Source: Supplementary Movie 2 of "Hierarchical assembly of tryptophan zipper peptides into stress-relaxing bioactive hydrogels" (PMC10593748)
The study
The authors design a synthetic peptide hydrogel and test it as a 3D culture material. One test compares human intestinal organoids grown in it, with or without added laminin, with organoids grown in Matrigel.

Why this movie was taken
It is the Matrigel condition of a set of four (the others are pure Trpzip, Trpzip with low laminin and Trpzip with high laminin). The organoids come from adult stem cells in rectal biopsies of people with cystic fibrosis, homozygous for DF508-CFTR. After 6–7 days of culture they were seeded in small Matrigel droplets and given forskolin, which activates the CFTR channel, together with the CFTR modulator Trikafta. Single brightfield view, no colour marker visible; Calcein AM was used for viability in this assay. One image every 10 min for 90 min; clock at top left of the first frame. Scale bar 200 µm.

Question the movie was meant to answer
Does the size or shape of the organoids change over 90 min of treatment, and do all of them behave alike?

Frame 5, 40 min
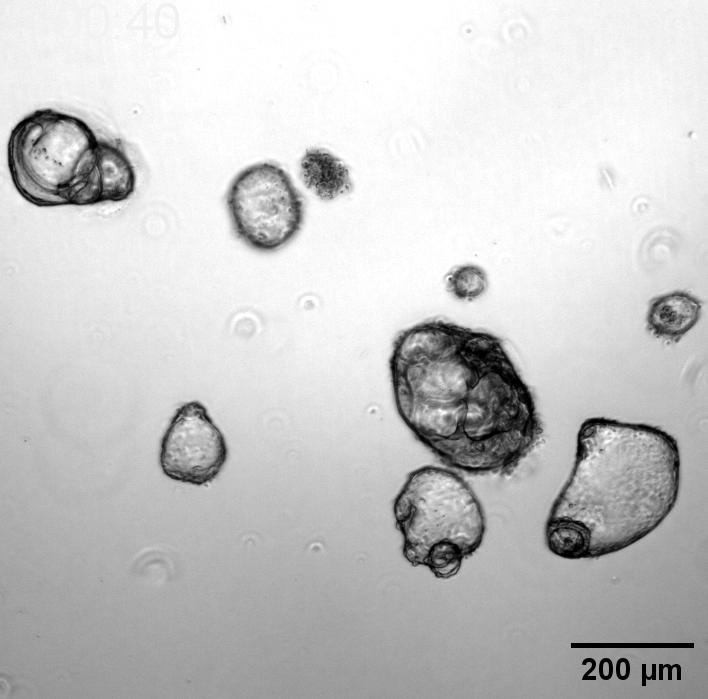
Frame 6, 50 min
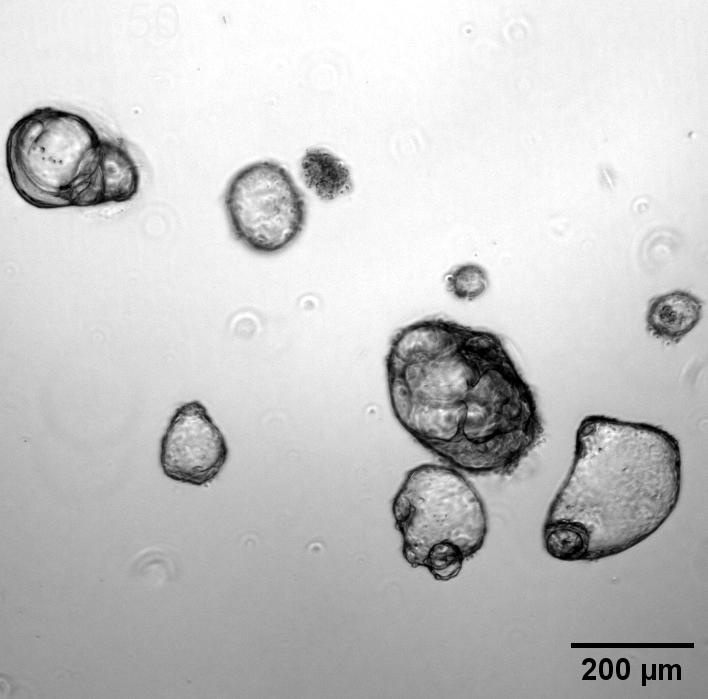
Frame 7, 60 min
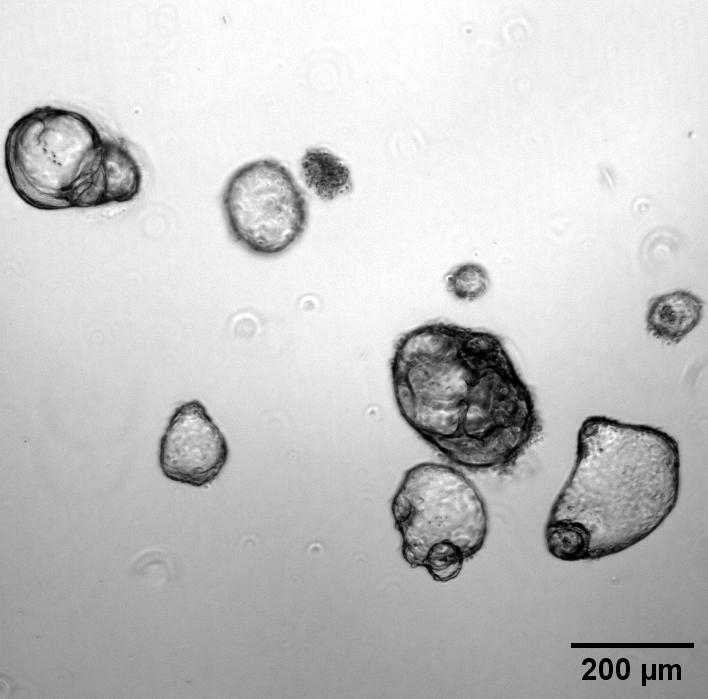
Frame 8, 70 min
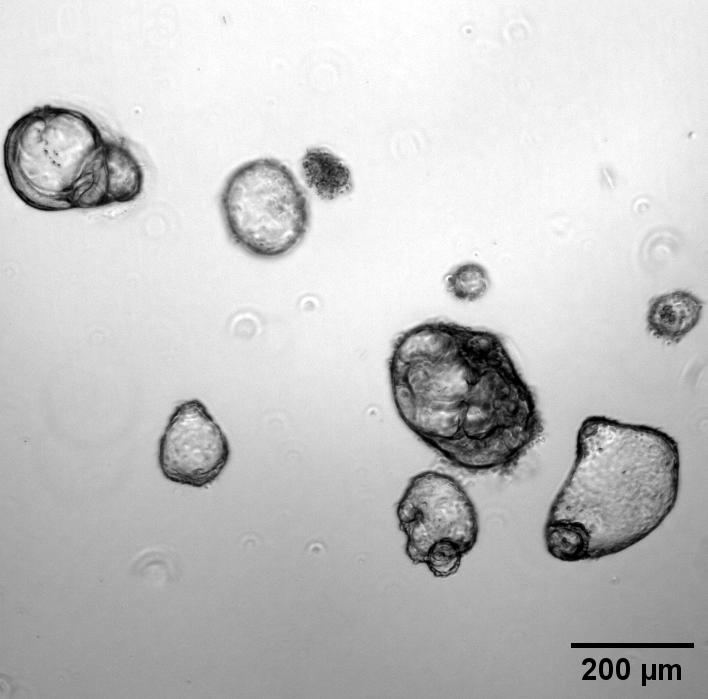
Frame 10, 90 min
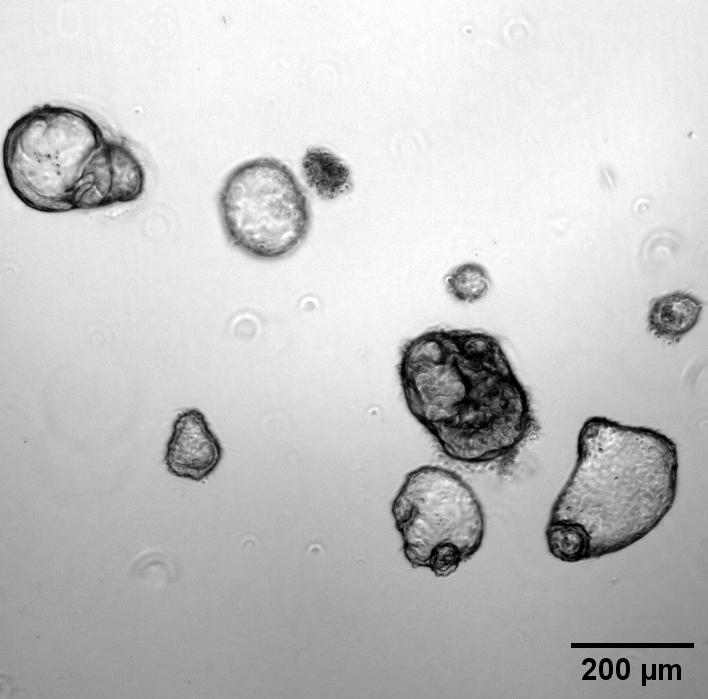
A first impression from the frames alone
A collapsed organoid refills faster than it was growing just before collapse. Seen: the main sac gained only slightly from 50 to 60 min, lost about a quarter of its projected area by 70 min, then regained about 11% and 8% of area in the next two intervals (80 min value from my notes). Established: cAMP-driven CFTR secretion inflates a sealed lumen, and wall tension and leak oppose it. Inference: secretory capacity was still present at 60 min, so the near-plateau was set by tension, matrix load or leak and not by CFTR shutting down. Refilling was slower than at a similar size around 20-30 min, so a residual leak or some loss of drive is also possible. If general, a late plateau in a swelling assay would understate CFTR function.

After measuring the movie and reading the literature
A burst gut organoid starts to fill again
One of five gut organoids that lost area in this movie shrank by about a quarter between two pictures and then refilled faster than in the ten minutes before, though more slowly than it had first grown at that size; what caused the slowing and the collapse was not tested.

The tests that would settle the interpretation, a CFTR inhibitor, a lumen dye, a pressure reading or 3D volumes, do not exist in these movies, and 4 of the 5 Matrigel organoids that lost area do not support it. What can be confirmed is one event in one organoid.

Organoids from people with cystic fibrosis swell when forskolin and Trikafta open CFTR, because salt and water enter a closed lumen. The first reader saw one deflate and refill faster than it had been growing, and inferred that its late slowing was not loss of CFTR activity.

The event is real. The lobed organoid gained 3.7% in area from 50 to 60 min, lost 24.5% by 70 min, then gained 10.5% and 8.0%; other thresholds and the main sac alone agree. The background is still, a dead clump nearby keeps its size and contrast, and the rim draws in on the four flanks that could be traced. Escape of lumen fluid through a brief breach is the likeliest cause, inferred; no breach is seen.

'Faster' is narrow. The refill, 663 and 578 px per 10 min, is about twice the single interval before collapse (318), equals the one before that (591), and is slower than the first pass at that size (774-786). An area-to-volume conversion gives the same ranking. So this organoid could still fill after 60 min. What slowed it at 50-60 min is open: tension, leak, contact with its neighbour or fading drive. Two other organoids lost area in that same interval, which favours leak; its free flanks slowed too, which weakens contact; a refill below the first-pass rate allows some loss of drive.

The other four did not refill faster: the small and edge organoids kept shrinking, the right-hand one stayed flat, and the large one regained a little, more slowly than before. In the high-laminin movie, two of two swelling organoids neither collapse nor plateau in volume rate, so the plateau is not universal and refilling is untestable there. The other two movies do not swell.

The source paper shows start and end images and an area under the curve, with no collapse mentioned in the passages read. The nearest paper opened reports porcine enteroids that burst and swell again; punctured zebrafish ears refill with raised flux. A swelling plateau under the triple modulator is published too. What is left as new is one rate comparison in one human organoid. A practical point, by inference: the 90 min image hides a collapse that would lower the area under the curve.

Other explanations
1. Leak already open at 50-60 min, or a small unseen burst and refill inside that interval (about 35%). For: the large organoid lost 9% and the right-hand one 4% in the same interval, and the right-hand one then stayed flat (+63, -69 px) and lost 4% more, as a steady leak would do. Against: no shrinkage of the lobed one is caught before 60 min. The first reader named leak as a possible brake, so this keeps 'not CFTR shutting down' but undoes the tension reading.
2. Contact with the large organoid (about 15%). For: the masks meet at 40-60 min and are 7-8 px apart afterwards (a check image). Against: flanks facing away also slowed (right +0.3, lower right +1.0 px), and the isolated top-left organoid slowed too.
3. Falling drive with time as main cause (about 15%). For: refill below first-pass rate at equal size; the top-left and oval Matrigel organoids, which did not collapse, also slowed late (volume rate 149 to 69-78 with one step of -8, and 69 to 1). Against: the lobed rate rose after 70 min; the two high-laminin organoids hold a near-constant rate to 90 min (about 537 and 87), but that is another well.
Rivals 1-3 and the mechanical brake share the slow interval; they can act together.
4. Rotation, focus or segmentation for the collapse itself (about 5%): against it; out-of-plane rotation is not measured.
5. Active contraction instead of a breach (about 10-15%): not testable without a pressure or dye readout.

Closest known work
PMC8235647 (opened), the nearest: porcine enteroids in a swelling assay suddenly collapse (seen at 80 min), which the authors read as rupture, and 'swell again at later time points'; they cite Dekkers 2013 for bursting in murine and human enteroids (that paper not opened). Same: collapse and re-swelling. Differs: pig tissue, guanylin; the passages read compare no refill rate with the rate before bursting.
PMC6773445 (opened): after puncture of the zebrafish otic vesicle, fluid flux rises above that of the unpunctured ear and decays as size is restored. Same: faster refill after deflation, read as pressure opposing flux. Differs: in vivo, deliberate puncture, unpunctured control, 3D volumes, n = 10.
PMC10572896 (opened): CF intestinal organoids on the triple modulator reach a swelling plateau at the high end of the assay. Same: plateau limits the readout. Differs: no collapse or refill in the passages found.
PMC10937908 (opened): segmentation of CF organoids; keywords found no collapse or refill.
PMC5408767 (tried): not in the open collection.
Left as new: only a rate comparison in one human CF organoid on Trikafta.

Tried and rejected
Drift, threshold choice, in-plane rotation and repeated frames: rejected. The first segmentation merged the lobed and large organoids, so a seeded watershed was used. Radial traces failed where the rims touch (a check radial block; a check 'to big' direction) and are not used. 
A general rule that deflation restores filling: not supported, 1 of 5. The small organoid went -26% then -10%; the right-hand one -4%, flat, then -4%; the edge one kept falling; the large one regained 3.5% after -9%, more slowly than before (volume rate 120 against 179), then lost 2% and 16%. 
A universal late plateau: rejected, as 2 of 2 swelling high-laminin organoids keep an almost constant volume rate. 
Not run because the material does not exist: inhibitor, dye, pressure, 3D volume, faster frames.

